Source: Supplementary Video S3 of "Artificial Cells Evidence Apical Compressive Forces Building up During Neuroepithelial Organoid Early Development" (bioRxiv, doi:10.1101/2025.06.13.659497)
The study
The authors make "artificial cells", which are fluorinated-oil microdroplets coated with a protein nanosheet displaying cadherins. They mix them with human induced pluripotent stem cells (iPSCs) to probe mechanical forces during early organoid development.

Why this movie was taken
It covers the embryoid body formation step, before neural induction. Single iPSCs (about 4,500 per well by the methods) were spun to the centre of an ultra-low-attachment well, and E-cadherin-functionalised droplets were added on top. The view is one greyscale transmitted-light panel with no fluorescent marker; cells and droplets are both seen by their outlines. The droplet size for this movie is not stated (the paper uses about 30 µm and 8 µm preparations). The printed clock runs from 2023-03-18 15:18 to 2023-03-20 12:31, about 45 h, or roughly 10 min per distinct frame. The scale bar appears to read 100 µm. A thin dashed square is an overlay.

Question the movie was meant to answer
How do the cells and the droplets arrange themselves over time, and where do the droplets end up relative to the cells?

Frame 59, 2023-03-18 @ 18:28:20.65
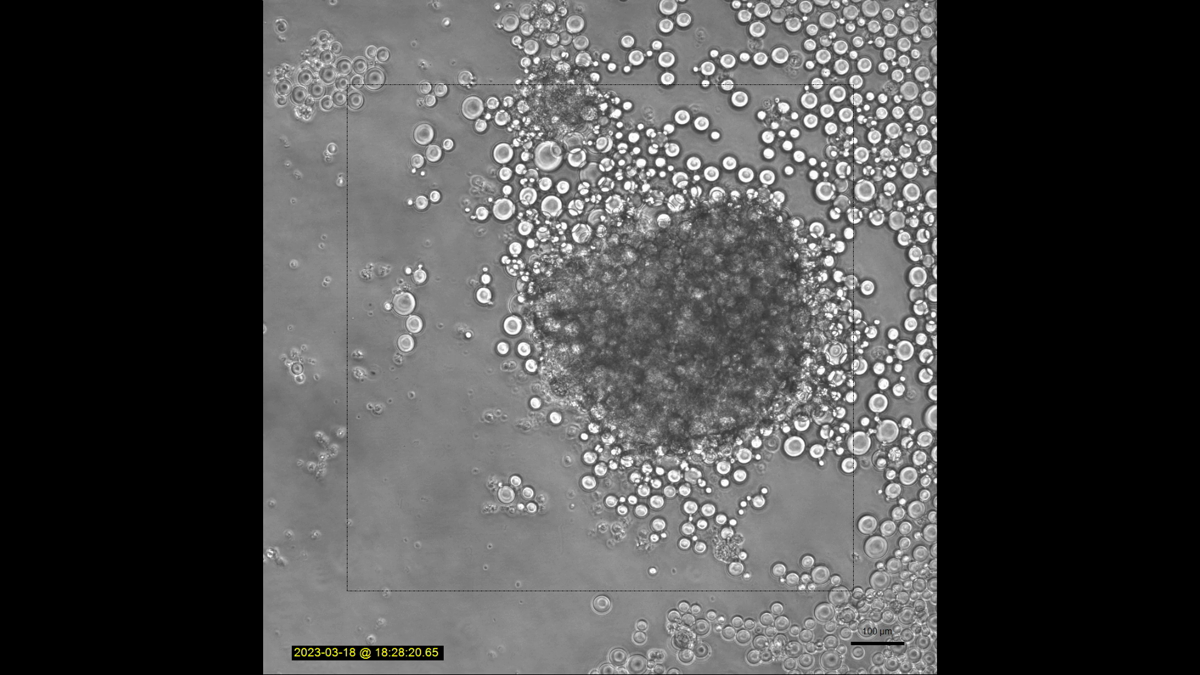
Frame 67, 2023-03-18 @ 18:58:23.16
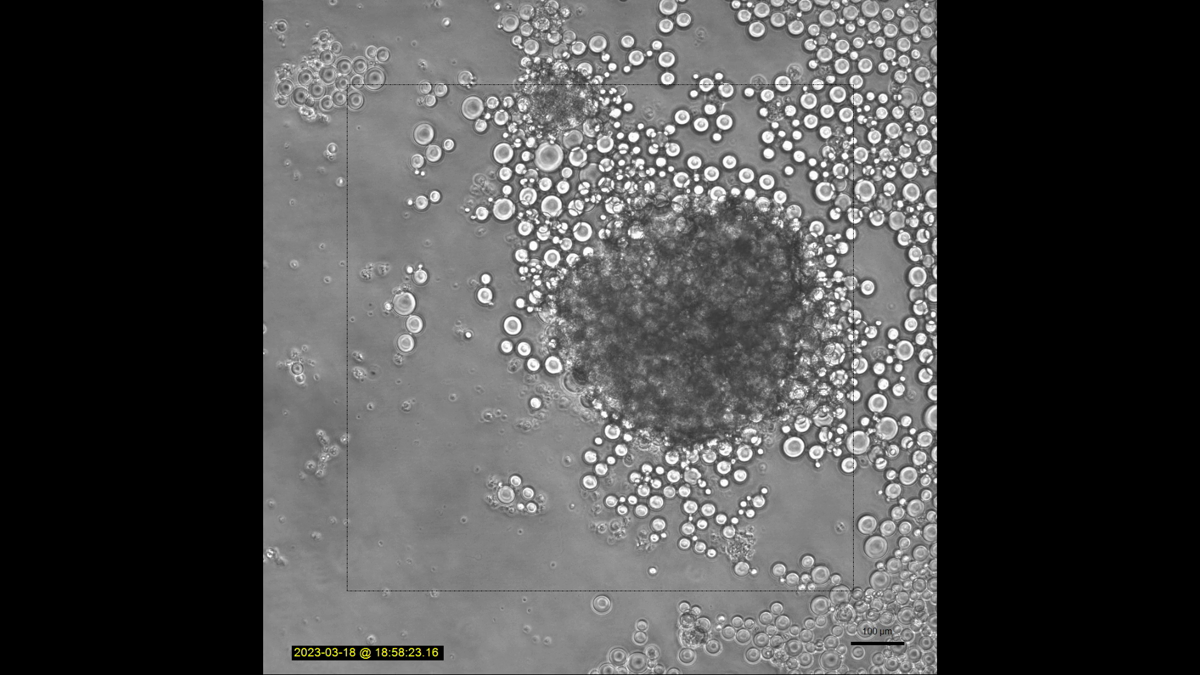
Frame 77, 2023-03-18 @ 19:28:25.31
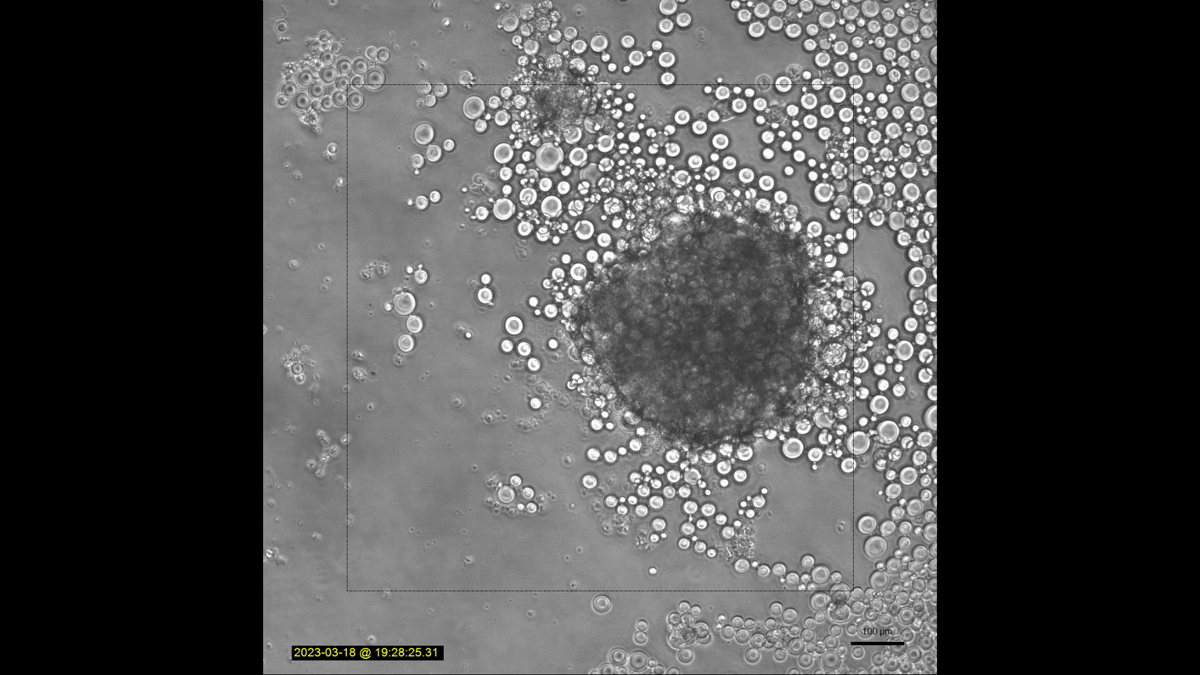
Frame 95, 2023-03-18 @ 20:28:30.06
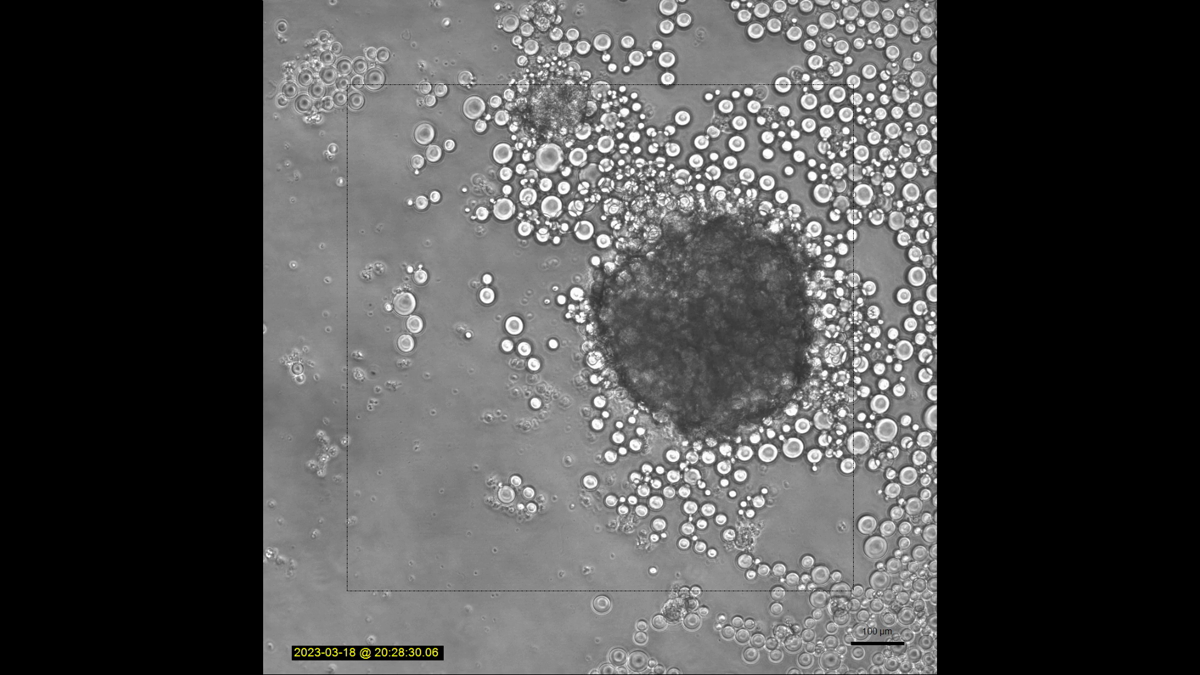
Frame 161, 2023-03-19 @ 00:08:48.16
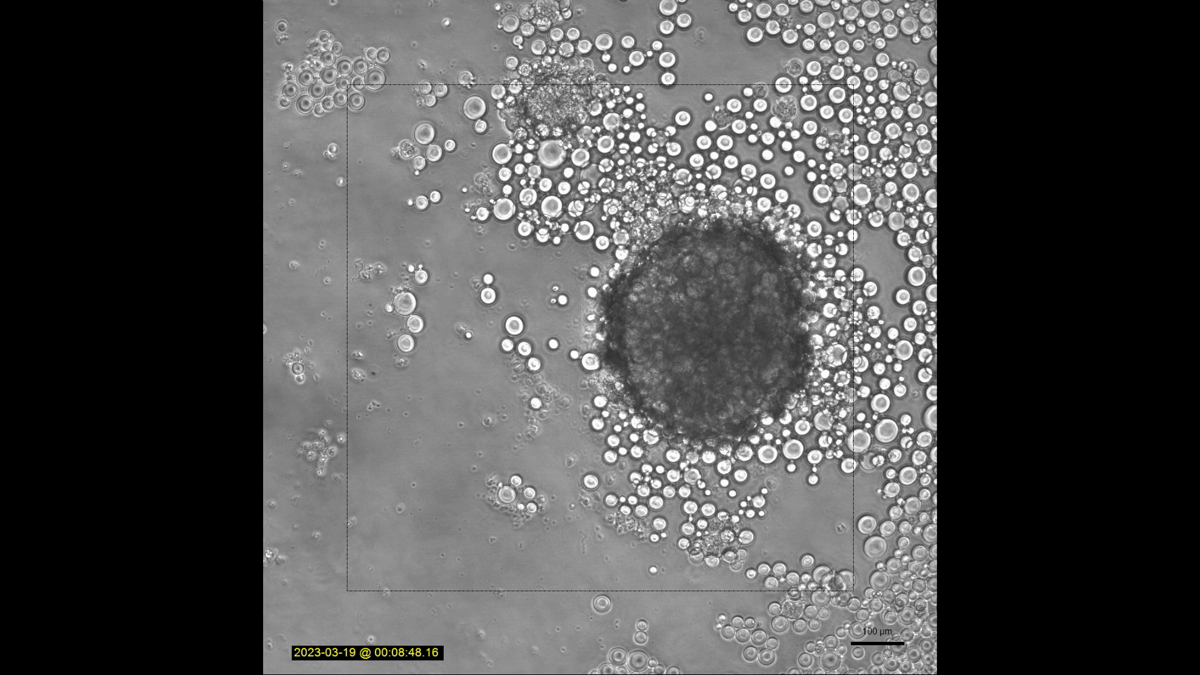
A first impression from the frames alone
The compacted body is too wide to be a solid sphere of about 4,500 iPSCs. The notes put the body at roughly 400-430 µm across at its minimum. Assuming about 15 µm per iPSC, 4,500 cells occupy about 8 million µm³, a solid sphere near 250 µm across. A 420 µm sphere holds almost five times that volume. Filling the difference would take about 2,000 droplets of 30 µm, probably more than lay in the sheet at the start. Either the body is strongly flattened, is hollow or loosely packed, contains many droplets, or was seeded with many more or larger cells. This bears directly on the incorporation question and does not depend on reading blurred outlines. If the body is flat, its later widening need not mean growth. The scale bar reading, cell size and cell number are all uncertain, and the upper lobe also took some cells, which enlarges the mismatch.

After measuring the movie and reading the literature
Embryoid body too wide for its stated cells
In the one movie that shows it, a clump of stem cells and oil droplets is about 405 µm wide at its tightest, too wide for a solid ball of the stated 4,500 cells; flattening, loose packing, droplets and an uncertain cell number could explain this, but the clump's height was never seen.

When single stem cells stick together in a non-adhesive well, they form a sheet and then pull into a ball. The first reader asked whether the ball in this movie is too wide for its stated cells. In this one body, it is. The cause is not shown: body height and cell number cannot be measured here.

The bar is 53 px for 100 µm. At its tightest the body is about 405 µm across, and 395-416 µm over a wide range of thresholds. A sphere of 408 µm holds 35.6 million µm³. The stated 4,500 cells, at assumed sizes and packing, fill about 8 million. The reader's nearly fivefold gap holds, with a range of three to seven.

Three ordinary causes could share it. First, cell number: the Methods give 9,000 cells per well for standard bodies and 4,500 for droplet bodies. The first-frame sheet would hold about 3,900-5,900 cells as a monolayer, before overlap and cells out of view, so it does not decide. Second, trapped droplets: about 220 per body is under a tenth of the sphere (inferred). Third, flattening: 0 of 4 volume budgets fills the sphere, even 9,000 cells plus droplets. The median heights needed are 91-235 µm. Side views of other aggregates found height-to-width ratios near 0.5 in early compaction (PMC11820107), although its 5,000-cell aggregates were rounder.

Some evidence goes the other way. All 3 seeded embryoid bodies in the paper that I could scale, in Figs. 4F and S9, are only about 255-300 µm wide. This is close to a sphere of 4,500 cells and speaks against overseeding as a rule, though fixation, slice position and particle type may lower it. The paper's text nevertheless says 400-500 µm, and its droplet-free bodies are about 460 µm or wider, so droplets are not needed for the width. Stem-cell bodies from thousands of cells averaged 429-511 µm at day 6 elsewhere (PMC9089918).

The body later widens to 490 µm. Without height this does not prove growth, but rounding up would narrow the footprint, so growth is the simpler reading (inference).

Central texture is clearer than in the larger S1 body, but this is not a height measurement. My automatic droplet count failed its control. None of the 3 other movies shows this stage.

Verdict: the mismatch is real for one body; an ordinary mixture with flattening is the likely cause, untested. It is a caution against computing volume or droplet uptake from a footprint, and of low novelty.

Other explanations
1. More cells alone, unflattened: about 10%. For: 9,000 in Methods 4.11. Against: 9,000 cells make a 311 µm sphere (268-355), or 340 µm (299-380) with droplets; about 20,000 cells would be needed at median packing. The sheet estimate gives no sign of that (weak), and the 255-300 µm seeded bodies speak against it. 2. Droplets fill most of the gap: about 5%. Needs about 2,000 at 30 µm; the paper counts about 220 of the large kind and about 440, range roughly 100-660, even of the 8 µm kind. My own droplet count failed, and deep droplets may be missed in print. 3. Hollow or fluid-filled: about 5%. For: dark patches in the Fig. 4F slice. Against: the S9 8 µm droplet embryoid body slice shows cells across its middle; neither is this body. 4. Swollen cells or wrong scale bar: about 5%. The bar is the same fraction of the field as in S1 and S4; free droplets are about 25-34 µm by eye, as expected for the 30 µm preparation.

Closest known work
Nearest: PMC11820107 (opened, passages): side-view imaging shows a thin DU 145 cell disc narrowing while its height rises; height/width 0.54 at 33 h for 10,000 cells and 0.49 at 28 h for 20,000. Same: early aggregates are wider than tall and bottom view alone misleads. Differs: cancer cells, agarose wells, no droplets, slower; at 5,000 cells they were rounder (0.82 at 43 h), which weakens the parallel for 4,500. PMC9089918 (opened, passages): hESC bodies from 1,000-11,000 cells; day-6 averages 429 µm (U-bottom) and 511 µm (V-bottom). Same: widths of this order are usual. Differs: no droplets, no height, later. PMC10855324 (opened): 250 cells give about 236 µm at day 7. PMC5300235 (opened): no usable value. PMC4264692 (abstract only): beads in mouse embryoid bodies. Left as new: only the volume mismatch for this one body.

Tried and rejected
First segmentation: wrong scale and ragged contours, discarded. A check: region limit clipped the right edge of late frames; redone in a check. Hough droplet count: 1,671 circles in frame 23 and 630 in a free-droplet field, marking cells and background and doubling droplets; it failed its positive control, so count and size are discarded. Radial contrast: falls with depth in S3, S1 and S4 but cannot be calibrated to height; the idea that in-focus texture proves a flat base was dropped.

